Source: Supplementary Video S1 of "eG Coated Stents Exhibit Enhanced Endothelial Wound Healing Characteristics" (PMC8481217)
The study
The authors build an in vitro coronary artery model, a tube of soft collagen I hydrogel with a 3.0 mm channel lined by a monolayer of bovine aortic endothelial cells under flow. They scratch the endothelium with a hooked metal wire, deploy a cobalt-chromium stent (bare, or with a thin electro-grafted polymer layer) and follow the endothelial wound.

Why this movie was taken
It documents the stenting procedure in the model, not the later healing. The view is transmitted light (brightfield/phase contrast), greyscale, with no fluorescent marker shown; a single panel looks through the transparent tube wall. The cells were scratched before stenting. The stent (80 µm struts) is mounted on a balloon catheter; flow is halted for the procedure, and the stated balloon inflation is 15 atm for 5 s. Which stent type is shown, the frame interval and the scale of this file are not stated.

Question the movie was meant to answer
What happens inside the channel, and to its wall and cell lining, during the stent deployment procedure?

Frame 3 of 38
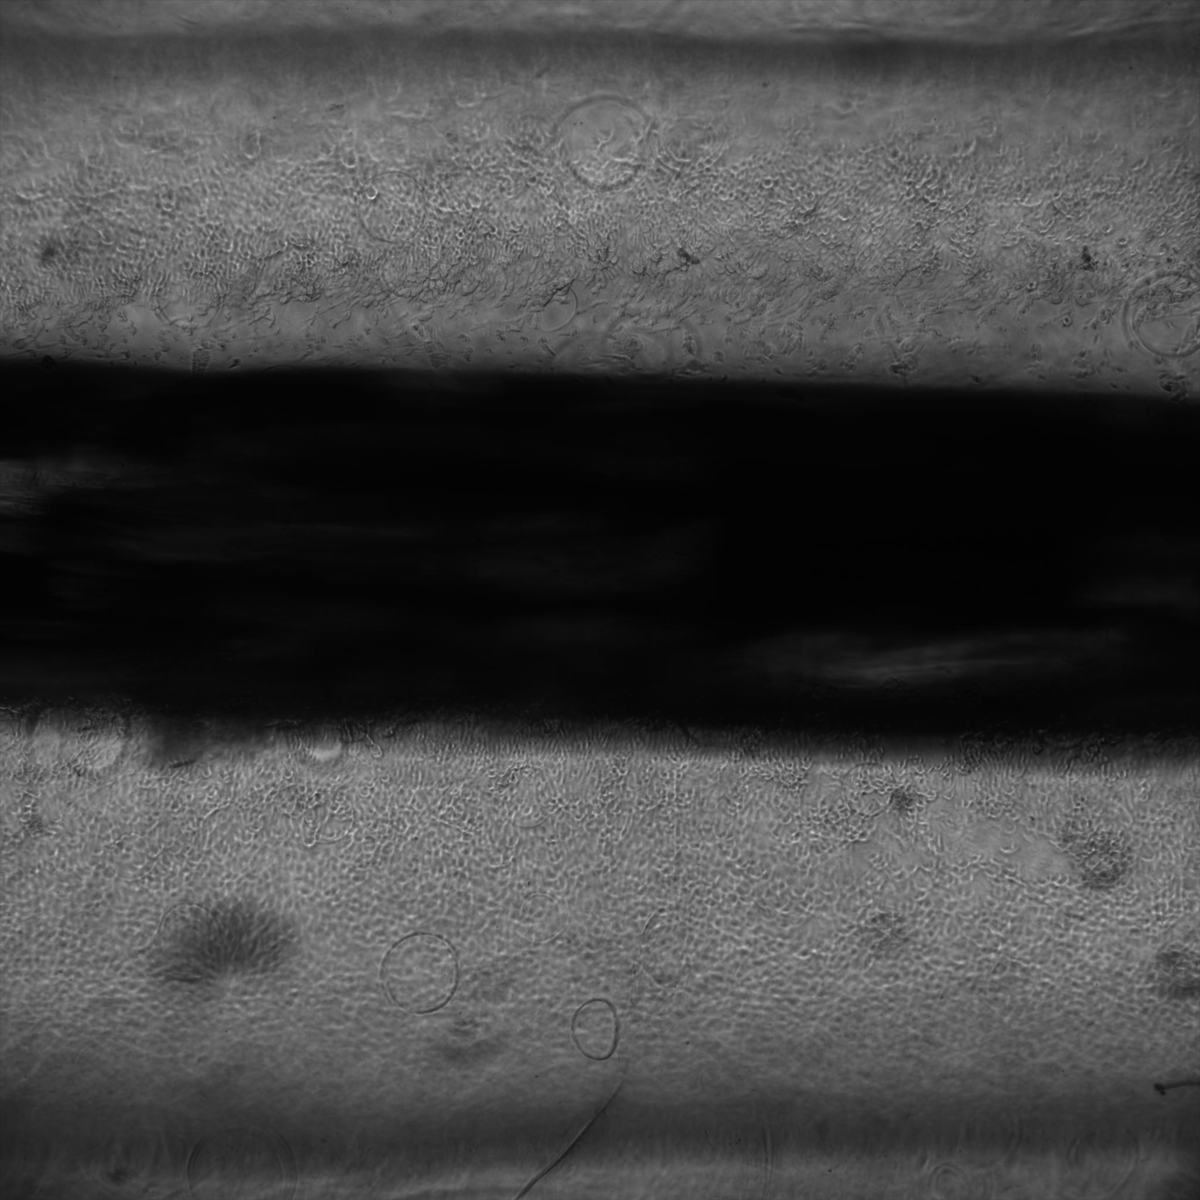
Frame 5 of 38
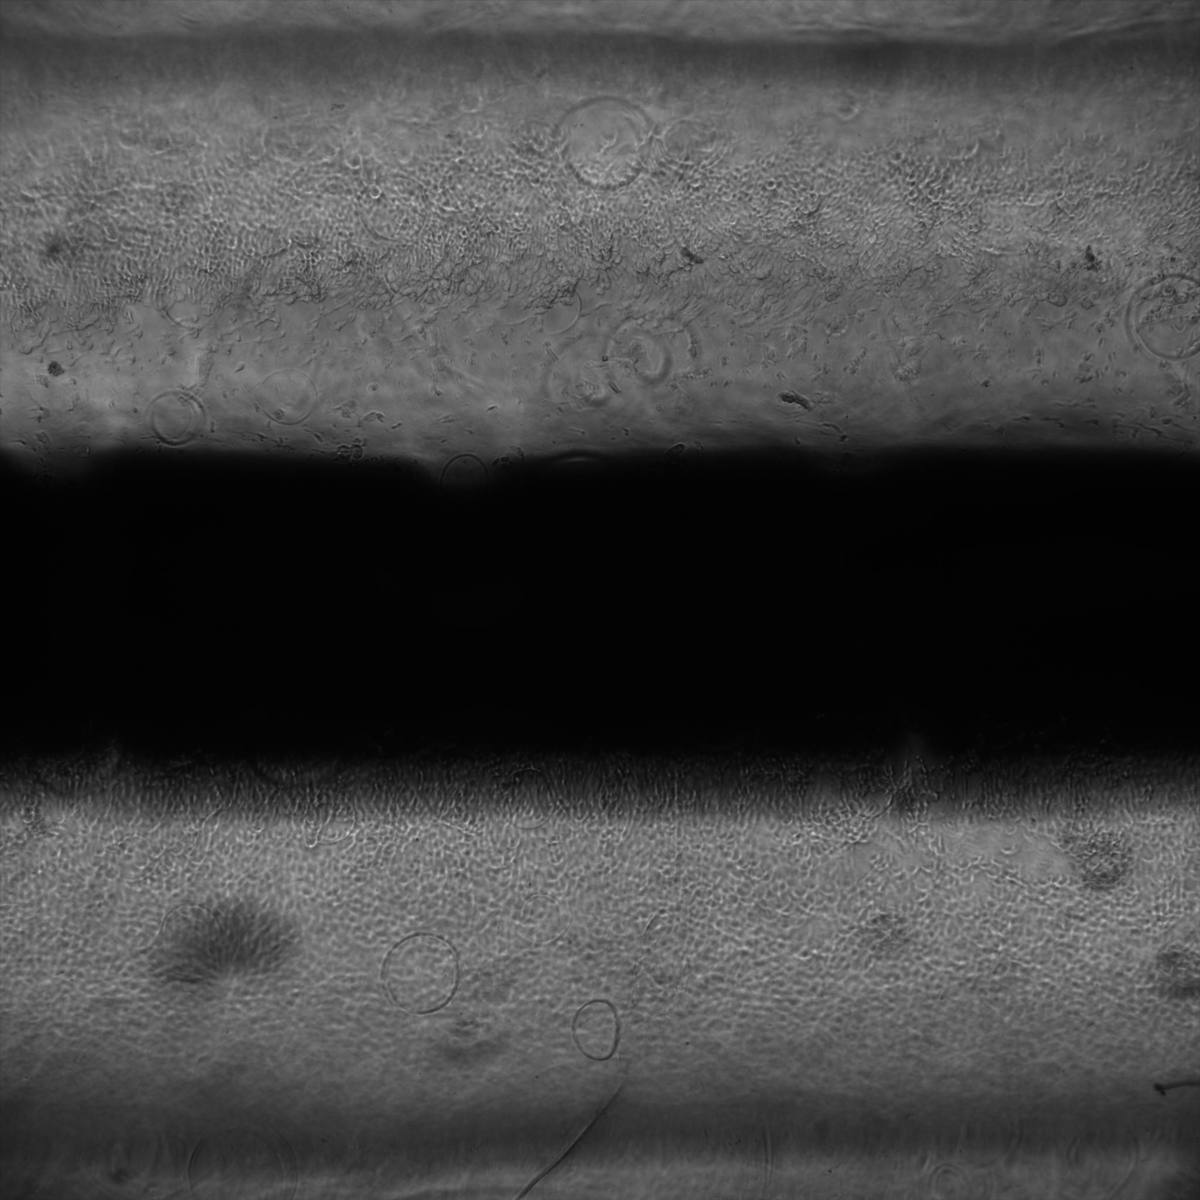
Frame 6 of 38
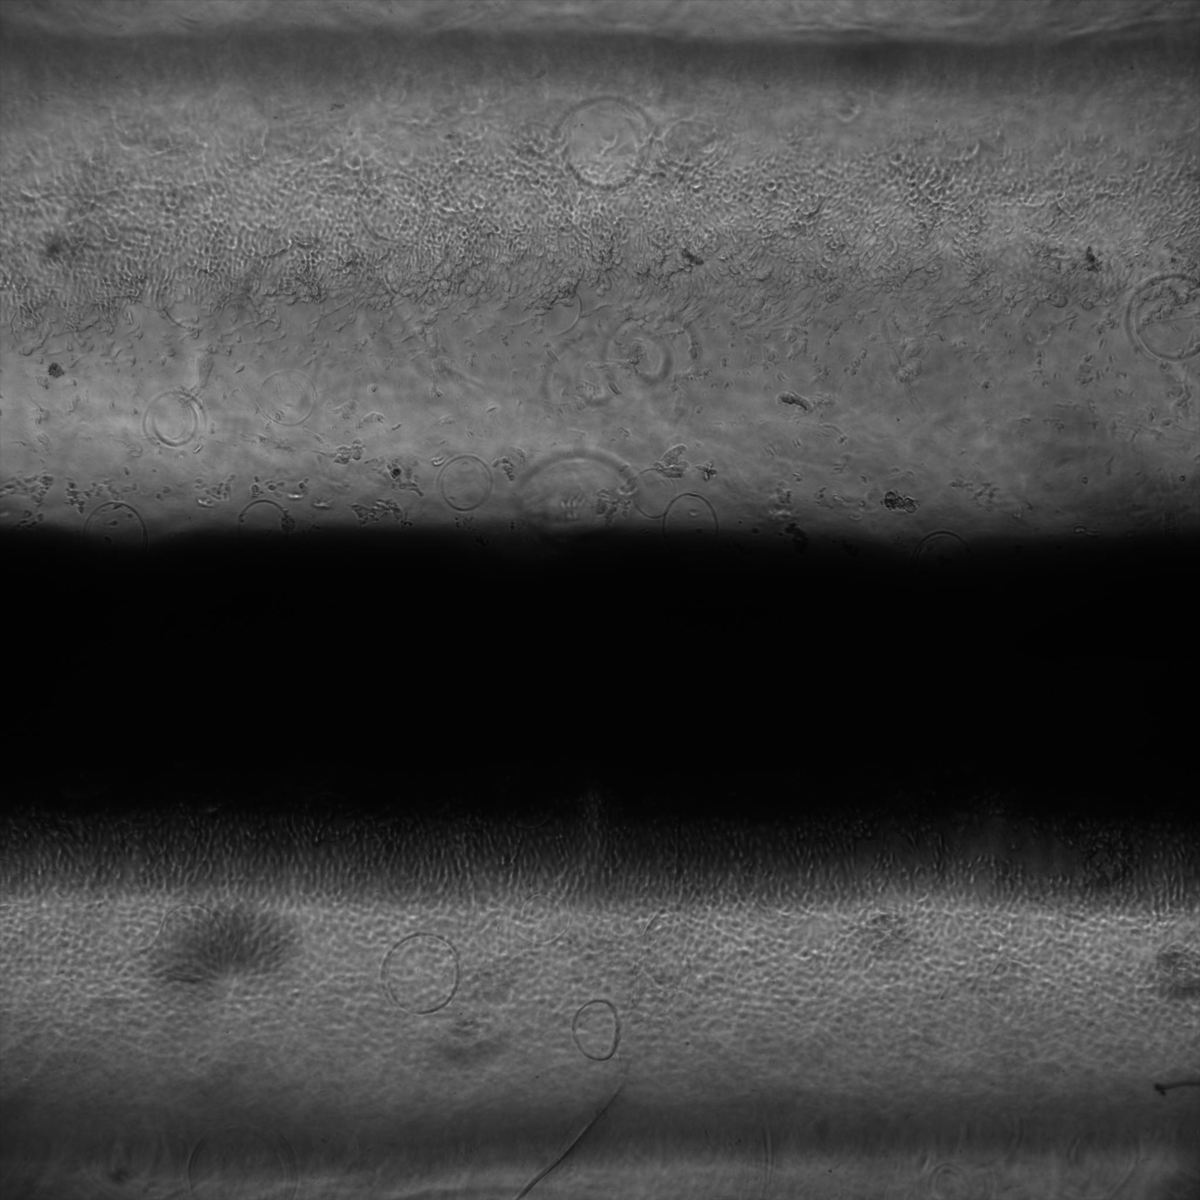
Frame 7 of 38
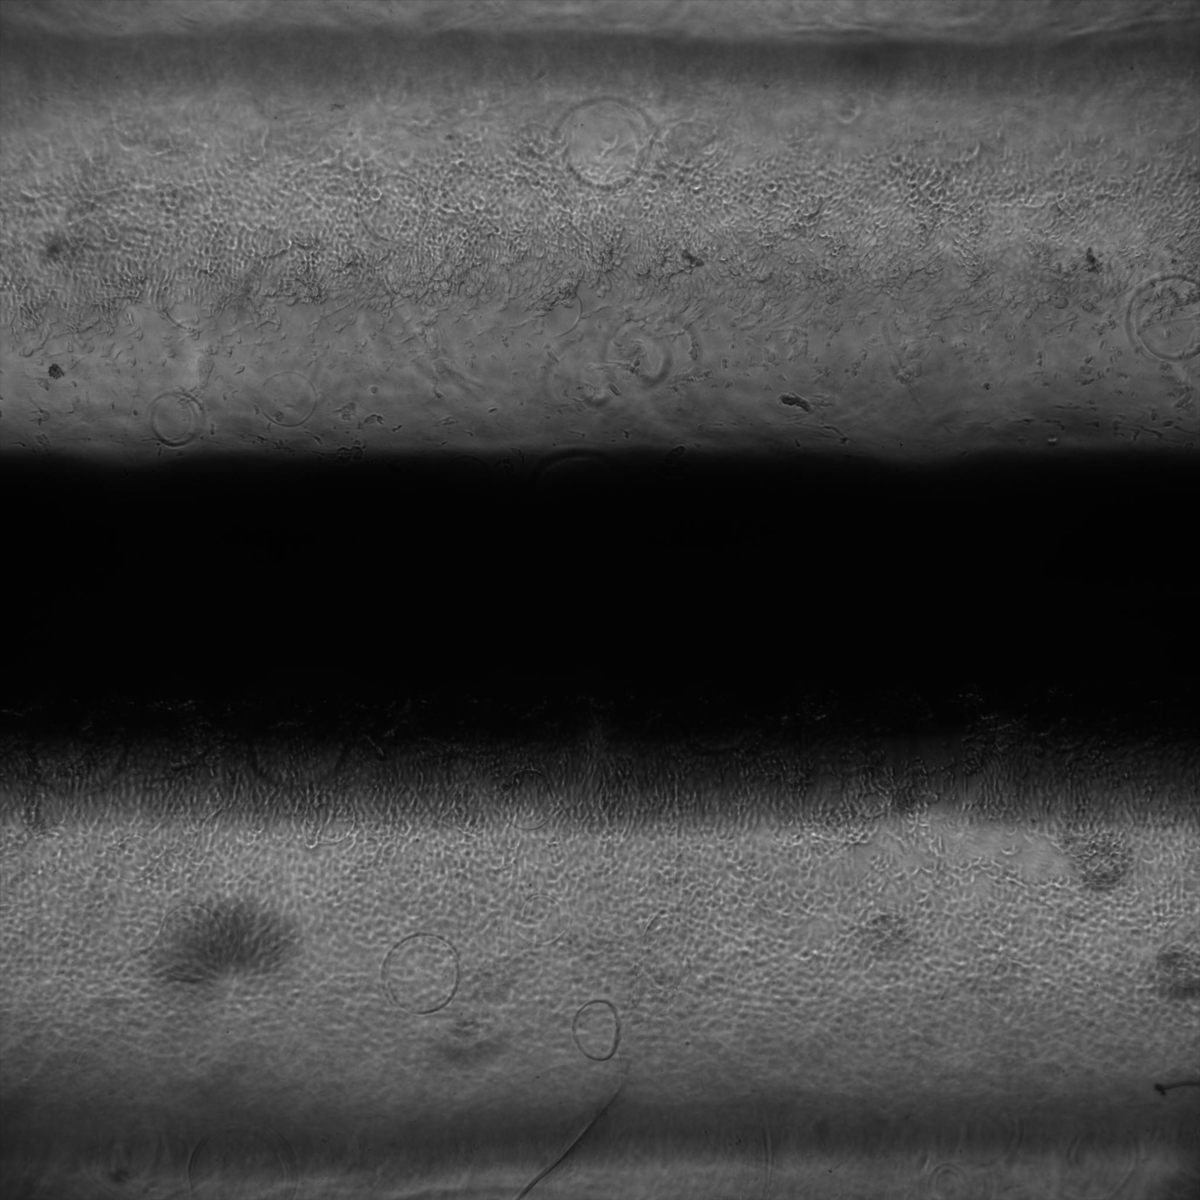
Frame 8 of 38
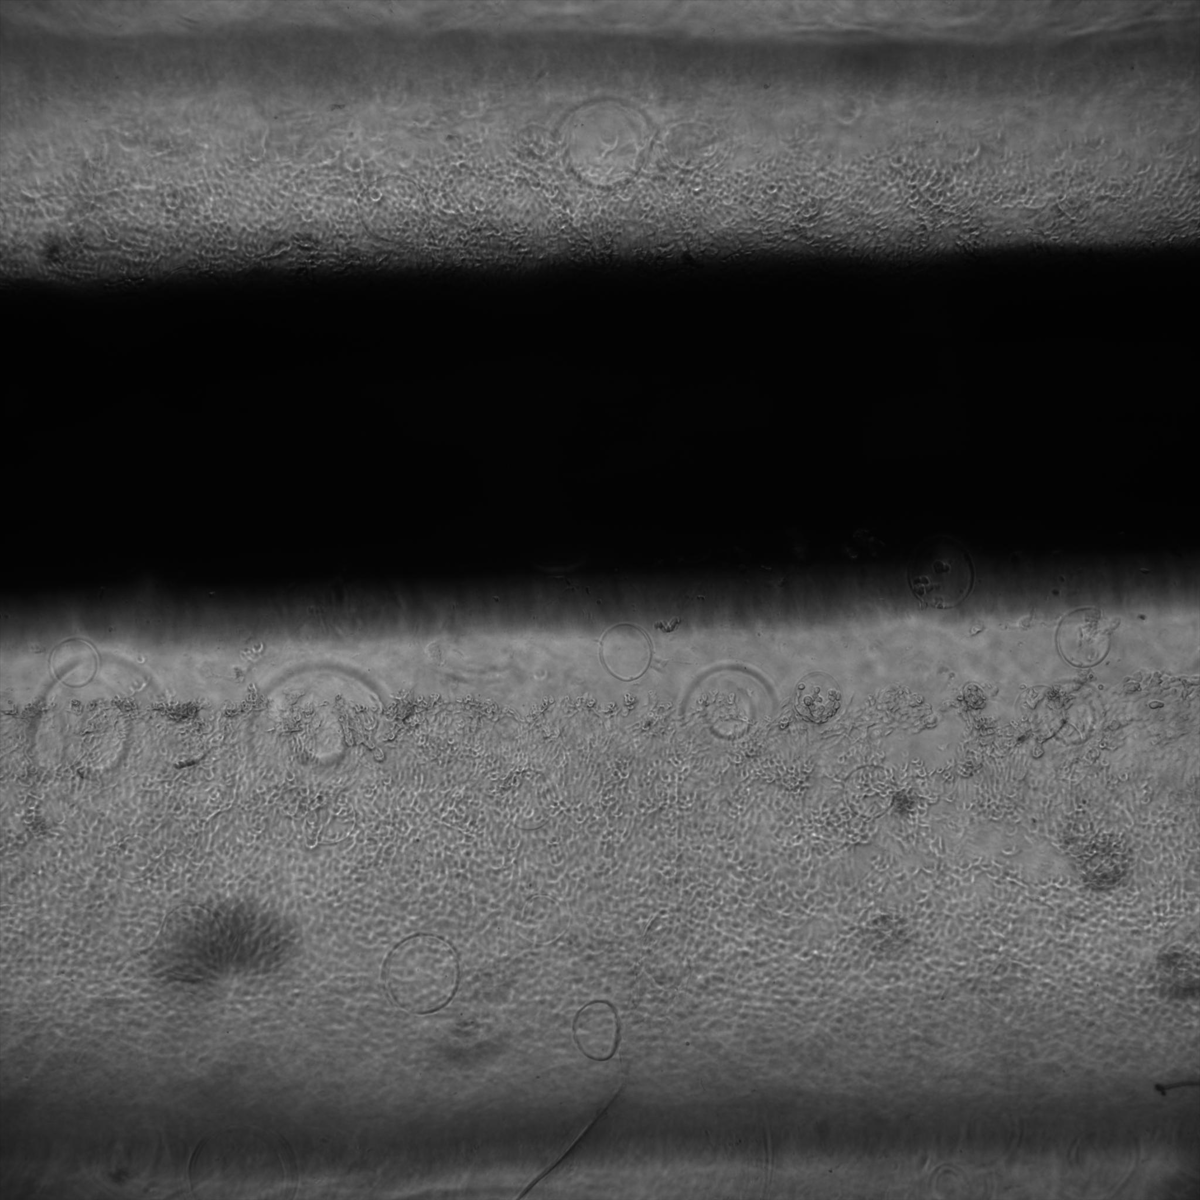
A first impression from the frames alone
Device entry, not expansion, causes the clearest endothelial loss, and only on one side. Seen: before the device arrives, packed cells reach nearly to this wound margin and bulky folded clumps hang over it. Once the crimped device is in view, the same strip is smoother matrix with scattered cells, and the large clumps are missing when the device slides away. The opposite margin stays straight and packed through several slides. Established: catheter contact can denude endothelium. Inference: the scratch had already weakened adhesion beyond its visible edge on this side, so a light scrape removed it. The starting wound for healing studies would then be set partly by uncontrolled catheter contact.

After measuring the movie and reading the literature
Stent catheter widens scratch wound before stent expands
In one film of a lab-made artery already scratched to make a wound, a further strip of cells (very roughly 0.15 to 0.25 mm wide) was lost along one edge as the folded stent slid in, before the balloon was inflated; cells on the other side thinned later, once the stent was expanded.

This rests on one device entry in one movie, with no passage-only or no-device control and no adhesion or death stain. The event is seen; its cause is inferred.

The endothelium was scratched beforehand. The bare lane has a packed sheet with lifted flaps above and a straight packed edge below. Between frames 2 and 3 the crimped stent enters and cells disappear from a strip along the upper edge. Cell texture there falls by over 20% in 60 of 90 tiles by frame 6. The same test gives 0 of 90 between frames 1 and 2, 0 of 90 in the lower strip, and 0 of 90 in the intact upper field. The exposed strip shows sharp isolated cells and fixed landmarks, so defocus does not explain it.

Width is less certain. At one threshold the margin retreats by a median 85 px (41 of 55 columns), but at the highest only 18 of 55 columns retreat, because the right-hand sheet had weak contrast beforehand. The loss is stronger on the left (36 of 48 tiles) than the right (24 of 42). I therefore give only roughly 0.15-0.25 mm, scaled from the channel.

Surviving upper texture moved mostly 13-19 px toward the wound and along the axis, though with weak correlations. That argues for removal and drag, not retraction. Once formed, the margin was stable: 0 of 46 columns retreated further from frame 5 to 14.

Contact with the device is the likeliest cause, but it fell between frames. A dark dome, probably an air bubble, rides on the same side in frame 4; the loss is seen one frame earlier, yet an earlier bubble is not excluded. The upper wall had also begun shifting by 1-6 px before the device was visible.

The contrast with expansion does not hold. With the stent expanded, a lower band thins in 7 of 11 bins at frame 20 and 10 of 12 at frame 38, while neighbouring bands show 0 or 1. Zooms show smooth patches there, though shadow and wall deformation may add to this. 'One side only' applies only before inflation.

The paper names sliding as an in vivo injury mechanism but reports no widening on entry, and it normalises wounds to the first post-stent image. S2 begins after stenting and cannot test it. The nearest paper opened shows delivery-system damage beside stents in pig coronaries. What is left as new is a single before-and-after view beside a scratch in this assay, useful as a caution.

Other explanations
(1) Air bubble carried with the device, about 15%. For: a dark dome, probably air, lies on the same side in frame 4, smaller domes in frames 9-12, bubbles between struts later. Against: the loss is already present in frame 3 and cells around the dome remain. An earlier bubble is not excluded.
(2) Fluid pushed by insertion or the flow stop shearing loose cells away, about 8%. For: free clumps vanish, and loose flaps would go first. Against: flat packed cells are also lost and the lower edge is unchanged.
(3) Sheet rolled back, compacted or retracted, about 4%. For: remaining upper field gains texture (ratio 1.11), so slight packing is possible. Against: displacement is toward the wound (weak correlations).
(4) Focus or wall-height change, about 3%. For: upper-wall shift of 13-19 px and texture loss far from the wound (y=120: 48 to 38) show a real height or tilt change. Against: the strip and its isolated cells are sharp.
(5) Spontaneous loss without a device: no control; margin 413 then 414 in the two frames before entry.

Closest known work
Nearest: PMC7005772 (opened, passages). Swine coronaries; Fig 4 legend: non-stented segments next to the stent show damage inflicted by guidewire and delivery system during placement; guidewire and imaging injury was mainly denudation. Same: delivery hardware removes endothelium apart from expansion. Left as new: the same field before and after entry, next to an existing scratch, on one side, in an in vitro collagen artery; one event.
PMC11286184 (opened, passages): friction on endothelial monolayers on soft substrate as a catheter model, detachment counted as damage. Differs: probe, no stent or wound edge.
PMC8553954 (opened, passages): stent denudation between struts attributed to hoop stress. Bears on the later lower-field thinning, which resembles it but was not tested.
PMC6307786 (opened, passages): review; angioplasty and stenting denude endothelium.
PMC3473031 (not opened; abstract): air-bubble contact harms endothelial cells; general support for the bubble rival.

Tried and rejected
Focus artefact and drift. Retraction as main cause. My earlier uniform 90 px, +33% wound widening was withdrawn: the column margin depends on threshold and the right half loses less; tile ratios with controls replace it. 'Not expansion' rejected. Phase correlation on frames 15-38 was meaningless because of struts and was not used. Repeat in S2 impossible.

